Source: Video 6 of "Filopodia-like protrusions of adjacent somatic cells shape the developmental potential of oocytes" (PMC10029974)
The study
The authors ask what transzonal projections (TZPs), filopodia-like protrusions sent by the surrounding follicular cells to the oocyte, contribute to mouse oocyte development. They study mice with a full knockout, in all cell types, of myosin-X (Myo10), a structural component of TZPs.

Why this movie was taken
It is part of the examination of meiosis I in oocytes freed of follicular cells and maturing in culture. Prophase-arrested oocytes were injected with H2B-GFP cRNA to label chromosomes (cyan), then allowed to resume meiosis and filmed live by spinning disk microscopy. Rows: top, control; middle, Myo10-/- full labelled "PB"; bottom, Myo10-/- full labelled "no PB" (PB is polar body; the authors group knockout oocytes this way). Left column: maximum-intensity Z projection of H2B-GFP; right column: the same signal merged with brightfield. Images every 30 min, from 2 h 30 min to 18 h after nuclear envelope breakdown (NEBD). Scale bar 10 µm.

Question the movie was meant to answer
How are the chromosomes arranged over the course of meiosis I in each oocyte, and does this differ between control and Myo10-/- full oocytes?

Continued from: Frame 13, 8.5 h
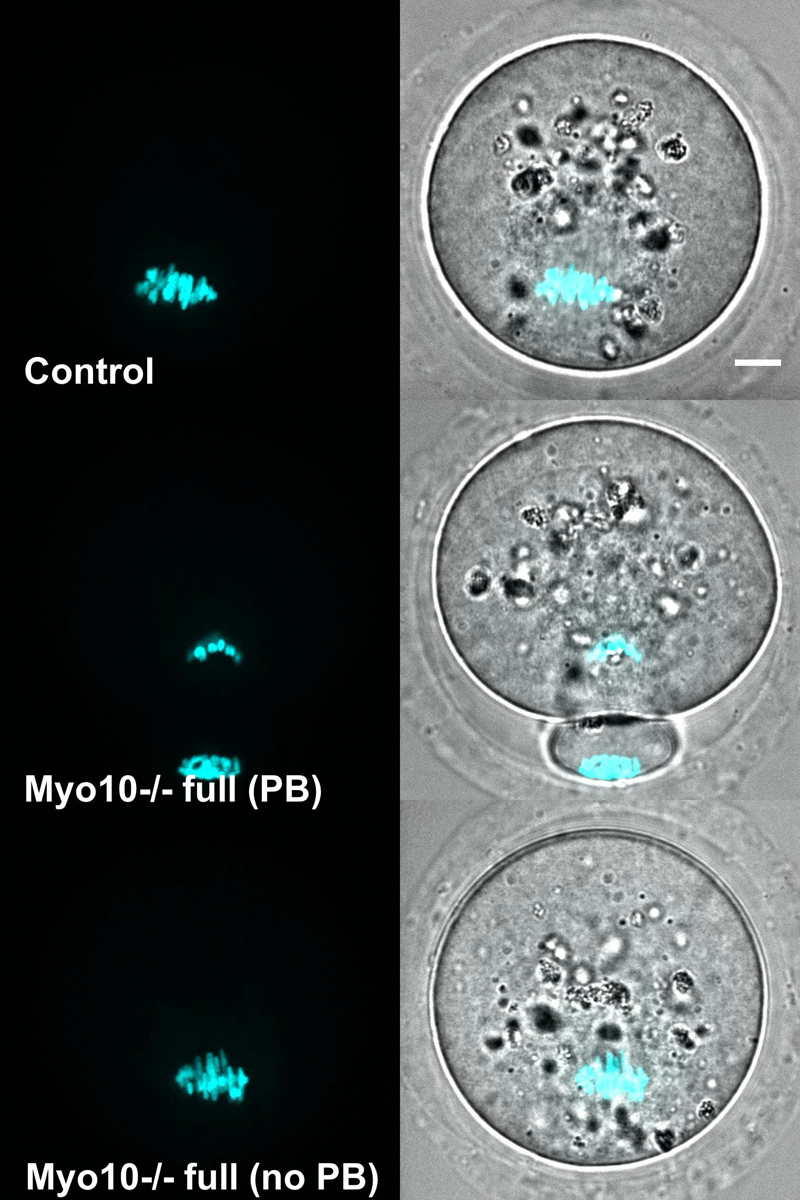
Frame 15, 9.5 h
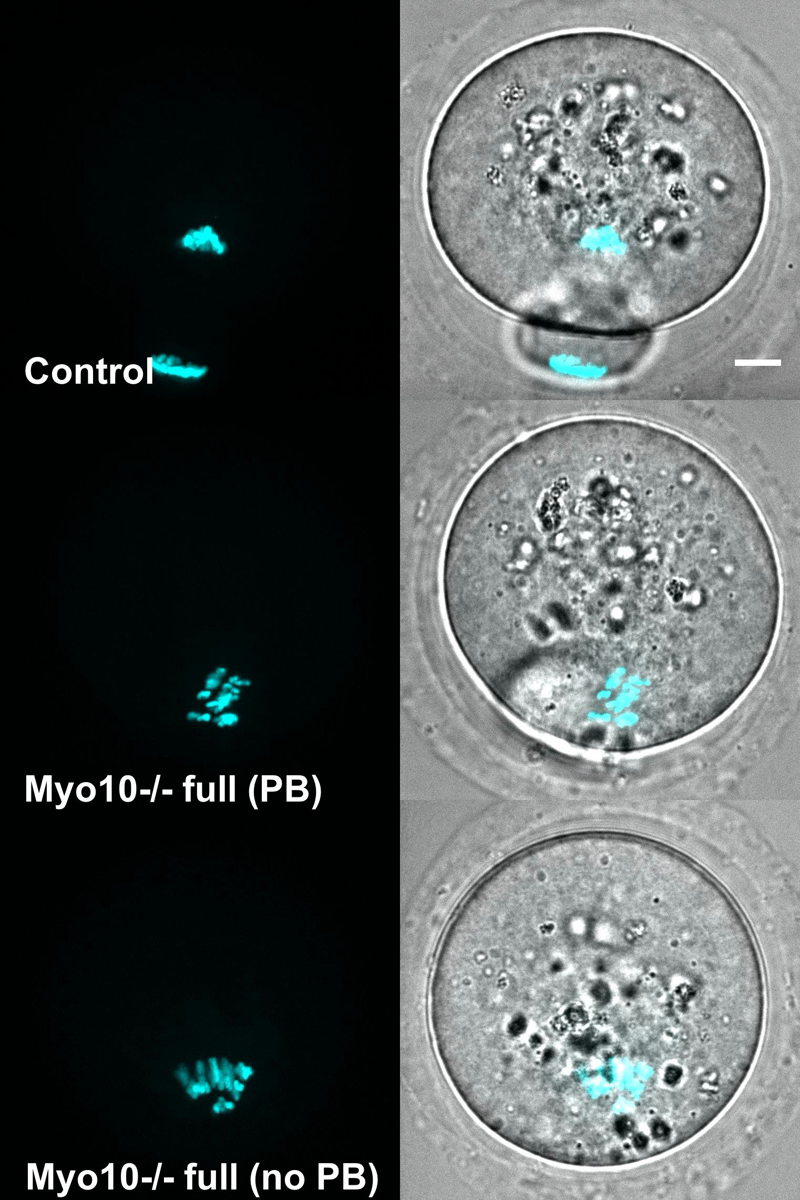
The control has now gone through anaphase I: its plate was still intact at 9 h, but by 9.5 h the homologues lie about 28 µm apart, one set in a polar body. The retained set also moved inward, so spindle elongation probably contributed. Its plate had migrated to about 17 µm from the cortex by 9 h, much the same distance from which the PB-labelled knockout divided, so spindle positioning before anaphase looks alike in the two.

In the PB-labelled knockout, the retained set looks fuller at 9 h, weakening the hint of unequal segregation, and the polar body becomes wrinkled. By 9.5 h the polar body is no longer in profile, and one scattered group of chromosomes lies near the cortex beside a smooth, out-of-focus dome. Rotation probably brought the polar body above or below the oocyte, while retained chromosomes began spreading on a meiosis II spindle; overlapping sets or polar body regression remain possible.

The no-PB oocyte stays in meiosis I. Its plate has loosened into a fan of elongated bivalents, with a few displaced toward the nearer cortex. Alignment is therefore not stably held, but a short delay is not yet arrest.

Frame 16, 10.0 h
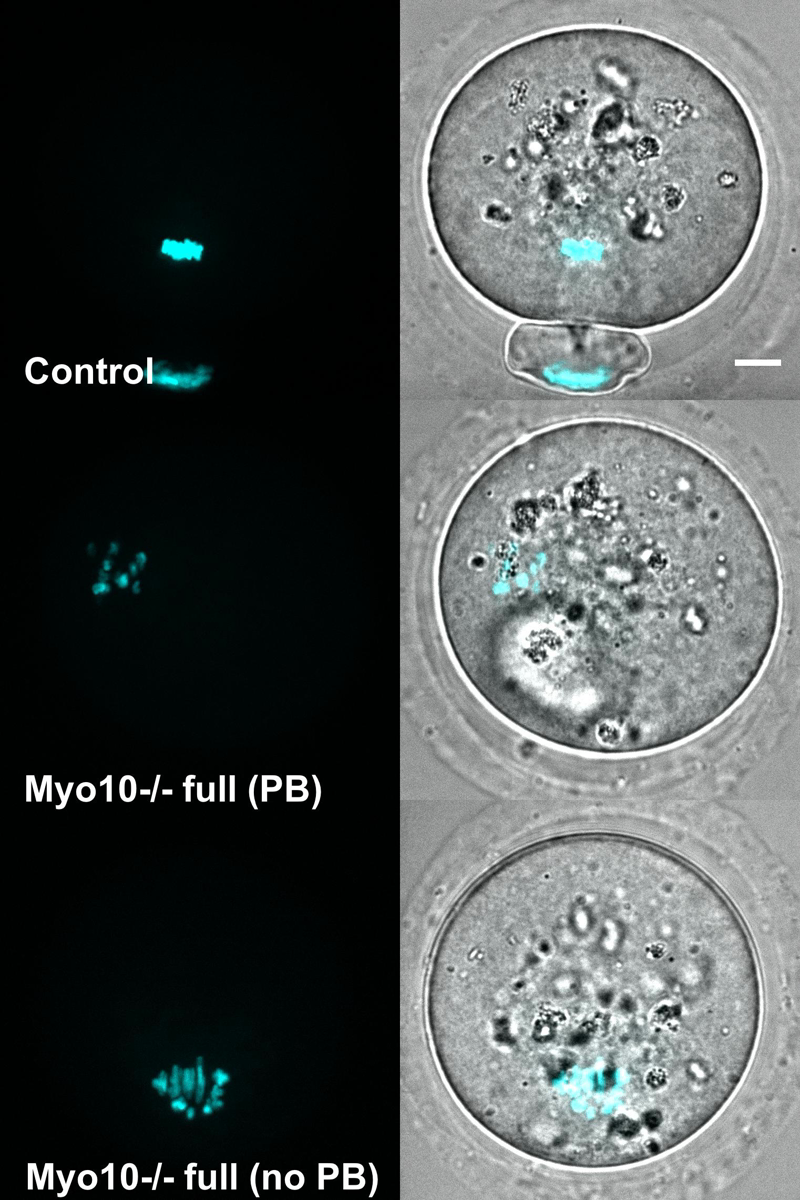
The control is completing meiosis I. Its two homologue sets remain about 27 µm apart, so separation has largely finished, and the retained set has tightened from a wedge into a compact band. Mouse oocytes normally enter meiosis II without decondensing their chromosomes, so this may be the start of that transition, but a plate cannot yet be assumed. The polar-body set spreads along the outer membrane and looks more diffuse. A dark streak inside the polar body, at its junction with the oocyte, could be central-spindle or midbody material, so abscission remains uncertain.

In the PB-labelled knockout, the visible chromosomes appear about 35 µm from their former position, smaller, dimmer and scattered. Cytoplasmic granules have also rearranged, favouring whole-oocyte rotation. The persistent dome argues against polar body regression, but which set is visible is unclear.

The no-PB oocyte remains in meiosis I: its central bivalents are still stretched in parallel while several lie along the cortical side, so incomplete alignment persists.

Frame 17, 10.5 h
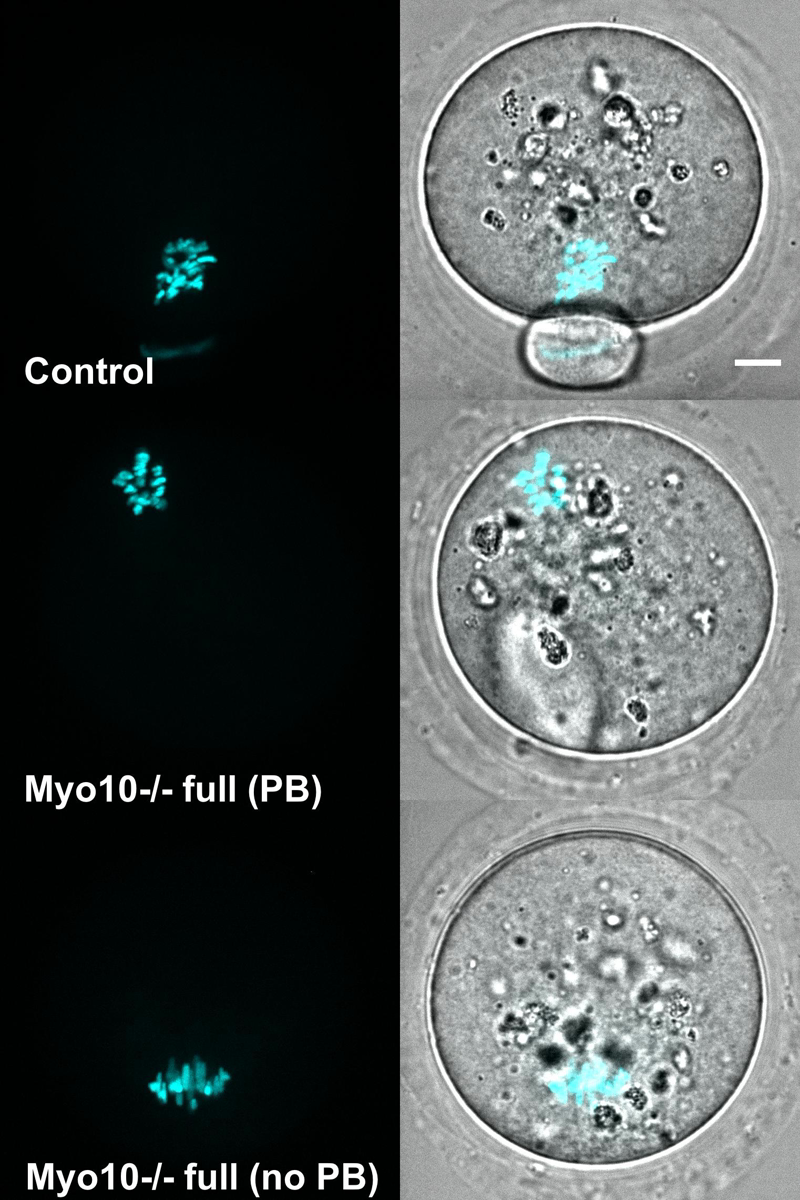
The control is now leaving telophase and reorganising its retained chromosomes, probably onto an assembling meiosis II spindle. Its compact band has opened within 30 min into individually resolved, elongated bodies, presumably dyads, spread over about 17 by 11 µm and about 4 µm closer to the polar body. The 10 h band is therefore better read as a telophase mass than as an early metaphase II plate. The polar body has rounded up and narrowed, as expected once its furrow closes, but abscission still cannot be confirmed. Its chromosomes form a fainter streak, perhaps partly out of depth.

In the PB-labelled knockout, the chromosomes are again bright and form a fuller cluster of separate bodies, favouring a retained set in a similar state. They lie about 20 µm from their 10 h position while the dome has barely moved, so rotation of oocyte and polar body together is not enough; the oocyte may have turned independently, or the chromosomes moved.

The no-PB oocyte has drawn its cortical-side bivalents back into a flatter plate of parallel, stretched bivalents. It can realign them, yet shows no anaphase.

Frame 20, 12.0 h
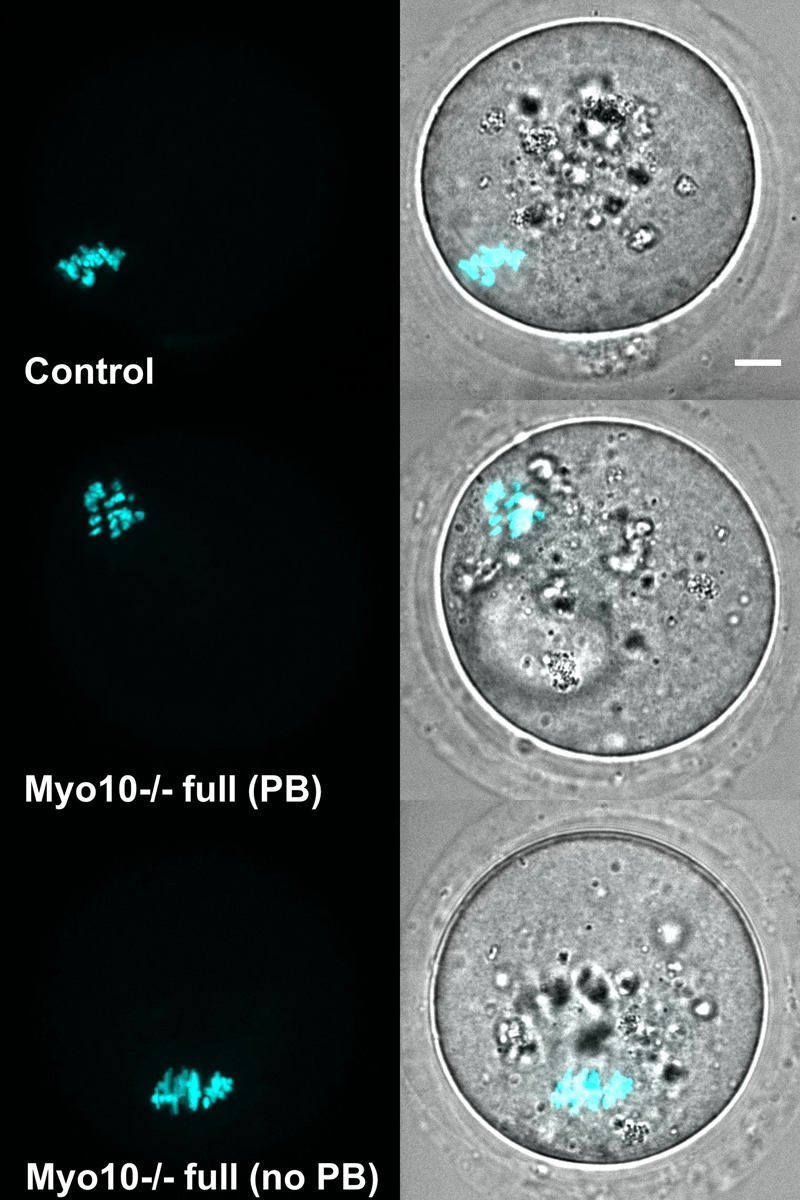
The control is settling into meiosis II. Its scattered dyads draw together by 11.5 h, then form a short, ragged band near the cortex by 12 h, probably an early metaphase II plate. In that last half hour the band also moves about 18 µm sideways, while most cytoplasmic granules shift far less. That argues for spindle movement, perhaps driven by actin flow once the midbody tether is lost, over whole-oocyte rotation. Its polar body fades to a very faint but persistent H2B-GFP streak by 11.5 h, then loses its smooth outline by 12 h, leaving granular material in place, so it has probably collapsed, although it may partly have moved out of focus.

The PB-labelled knockout keeps its separate chromosomes near the cortex without a clear plate. Its dome changes shape repeatedly, and no second set is visible.

The no-PB oocyte remains at metaphase I: its stretched bivalents stay in a plate about 10–12 µm deep, still about 16 µm from the cortex. At least 2.5 h after the control divided, it is probably blocked before anaphase, whether by checkpoint signalling or impaired APC/C activation, rather than unable to align chromosomes or move its spindle outward.

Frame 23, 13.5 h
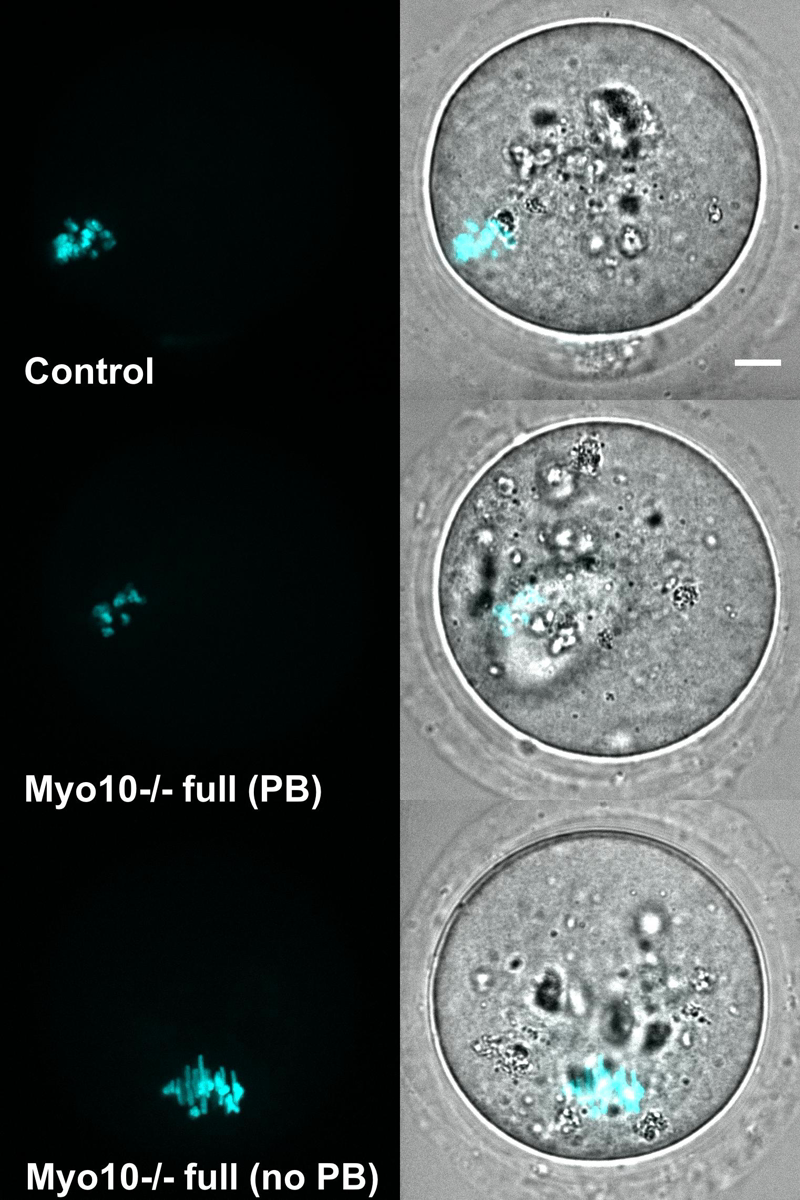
The no-PB Myo10-/- oocyte remains in metaphase I, about 4 h after the control's anaphase, with its bivalents under apparently stronger tension. Several are fine, parallel threads by 13.5 h, and the plate has deepened from about 10 to 13 µm without separating into two sets. Spindle forces probably stretch homologues still joined by cohesin. Extensive bi-orientation favours impaired APC/C–separase activation over a general attachment failure, but a few faulty attachments could still sustain checkpoint signalling.

The control's chromosomes stay beside the cortex, consistent with an anchored meiosis II spindle, but their band loosens into a cluster. The plate is either immature or tilted. Its collapsed polar body persists with a very faint H2B-GFP streak.

The PB-labelled knockout's chromosomes move about 22 µm to overlie the dome, mostly by 13 h, while some distant granules barely shift. Fewer, dimmer bodies remain visible, probably because the spindle is leaving the imaged depth rather than losing chromosomes.

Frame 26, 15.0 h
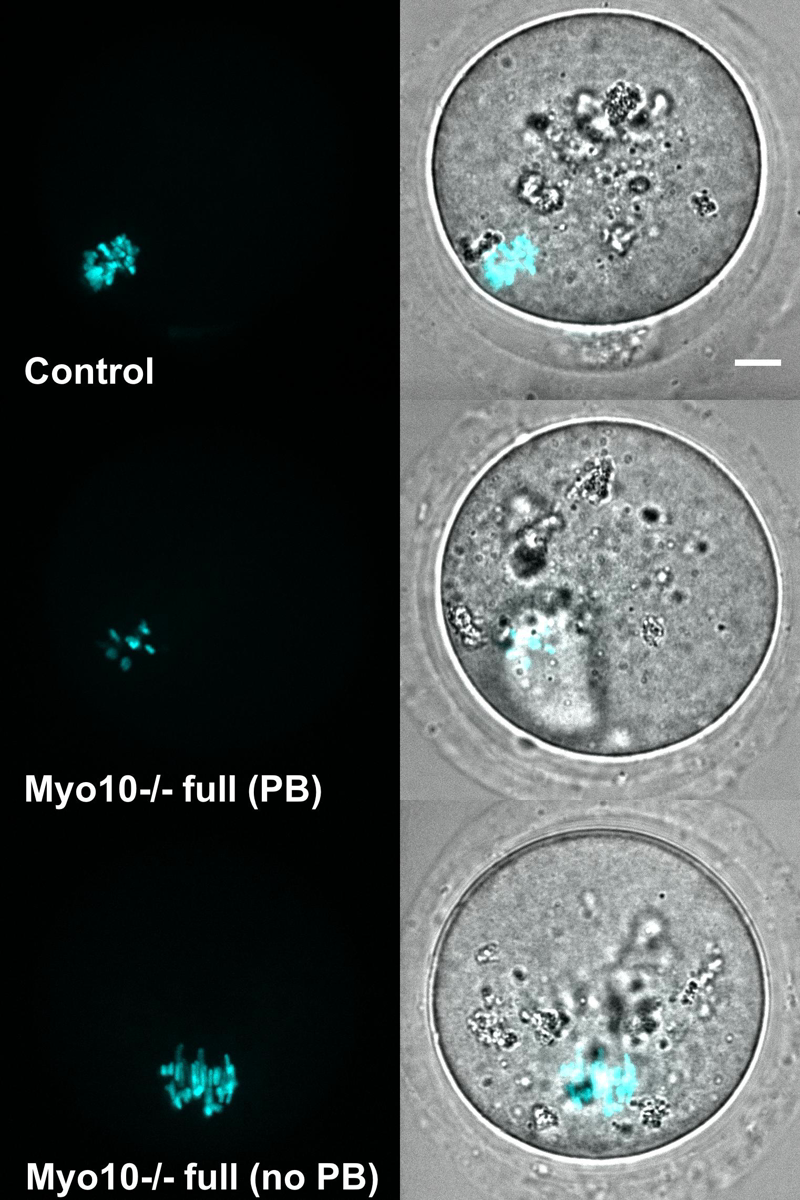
The no-PB Myo10-/- oocyte still holds its homologues together about 5.5 h after the control divided, while the spindle seems to keep pulling on them. Its bivalents remain fine, parallel threads, some near 10 µm long. By 15 h they are staggered along their shared axis, deepening the plate to roughly 16 µm without forming two sets. Persistent cohesion under tension fits weak APC/C–separase activation, though uneven pulling or sliding of bivalents could also reflect a few incorrect attachments.

The control's dyads open into a loose cluster at 14 h and regather into an oblique band by 14.5 h, which thickens by 15 h. This reversibility, with no split into two sets, suggests a meiosis II spindle tilting or still aligning its chromosomes near the cortex, rather than anaphase II.

In the PB-labelled knockout, only about eight small bodies remain distinct over the reshaped dome. That is too few for all 20 dyads, so incomplete depth coverage remains likely, and a polar-body origin cannot be excluded.

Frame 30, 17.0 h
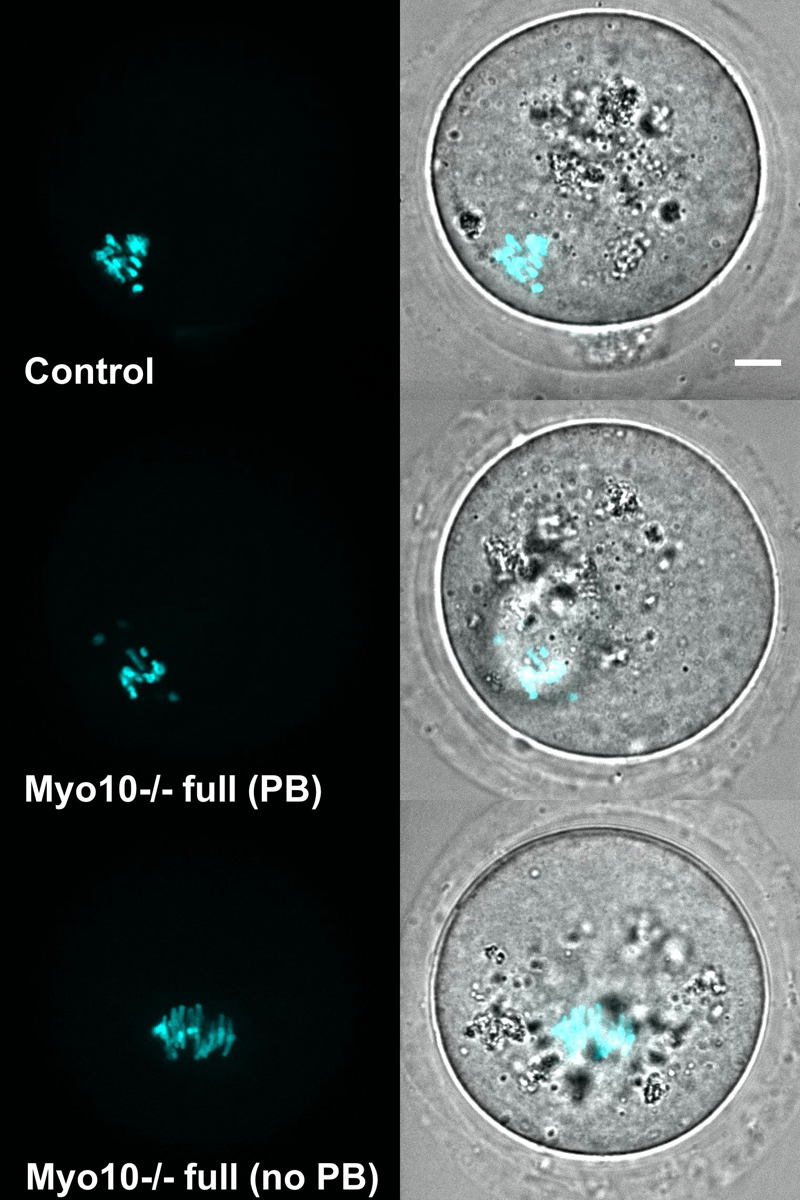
The no-PB Myo10-/- oocyte remains in metaphase I, about 7.5 h after the control's anaphase, and its spindle is undoing its earlier migration. Its chromosomes shift steadily inward by about 11 µm, from 17 to 27 µm from the cortex, while neighbouring granule clusters move much less, favouring spindle displacement over oocyte rotation. Tension and cortical anchorage thus appear separable: the bivalents remain parallel threads, yet the spindle is not held near the surface. Altered actin forces could explain this, but so could drift of a stalled spindle. The plate tilts, then shortens to about 12 µm by 17 h, so its earlier deepening was not progress toward anaphase.

The control's dyads alternate between short bands and looser clusters, so meiosis II alignment is still unsettled or viewed at changing tilts. Their centre backs off from the cortex slightly, from about 7 to 10 µm, so a small loss of contact is not peculiar to the arrested oocyte.

In the PB-labelled knockout, more chromosomes become visible by 17 h, with faint bodies around a brighter cluster, supporting incomplete depth coverage rather than chromosome loss. Its dome becomes rounder, but which set overlies it remains uncertain.

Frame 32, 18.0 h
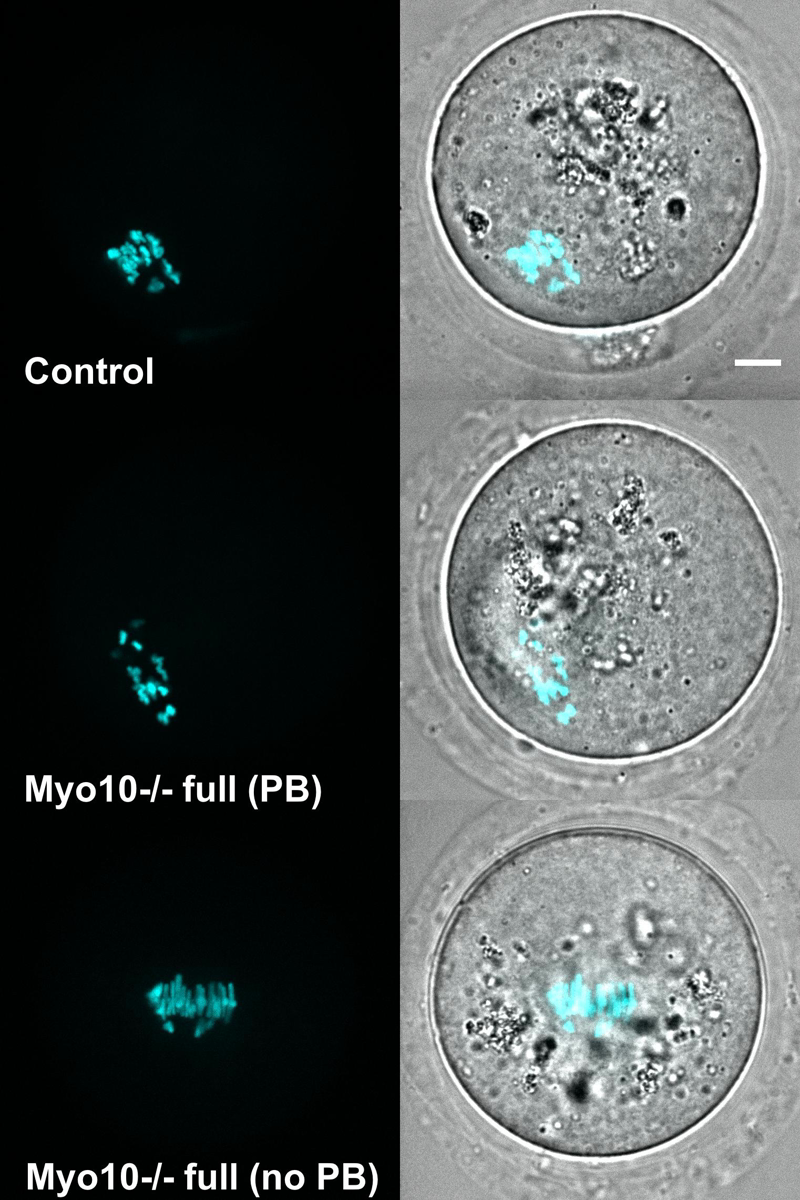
The no-PB Myo10-/- oocyte ends the movie in metaphase I, about 8.5 h after the control's anaphase. Its plate has moved another 7 µm or so inward to the cell centre while the large granule cluster beside it barely shifts, which strengthens the case for a spindle free of the cortex. The plate is level again by 18 h, with most bivalents stretched in parallel and a few bodies displaced to one side. Those stragglers could keep checkpoint signalling on, and in other mouse oocytes DNA damage triggers a checkpoint arrest even with bivalents attached and stretched (PMC5665484), so weak APC/C–separase activation without checkpoint signalling is not the only explanation for the block.

The control's dyads remain a ragged cluster, its centre now about 12 µm from the cortex, with no second division, as expected of an unfertilised egg holding in meiosis II.

In the PB-labelled knockout, more bodies become distinct, strung over about 23 µm beside a dome now flattened toward the cell's edge. Rotation probably brings them into the imaged depth. They form no compact plate, so meiosis II alignment may be poor despite successful division, but one tilted view cannot establish this.

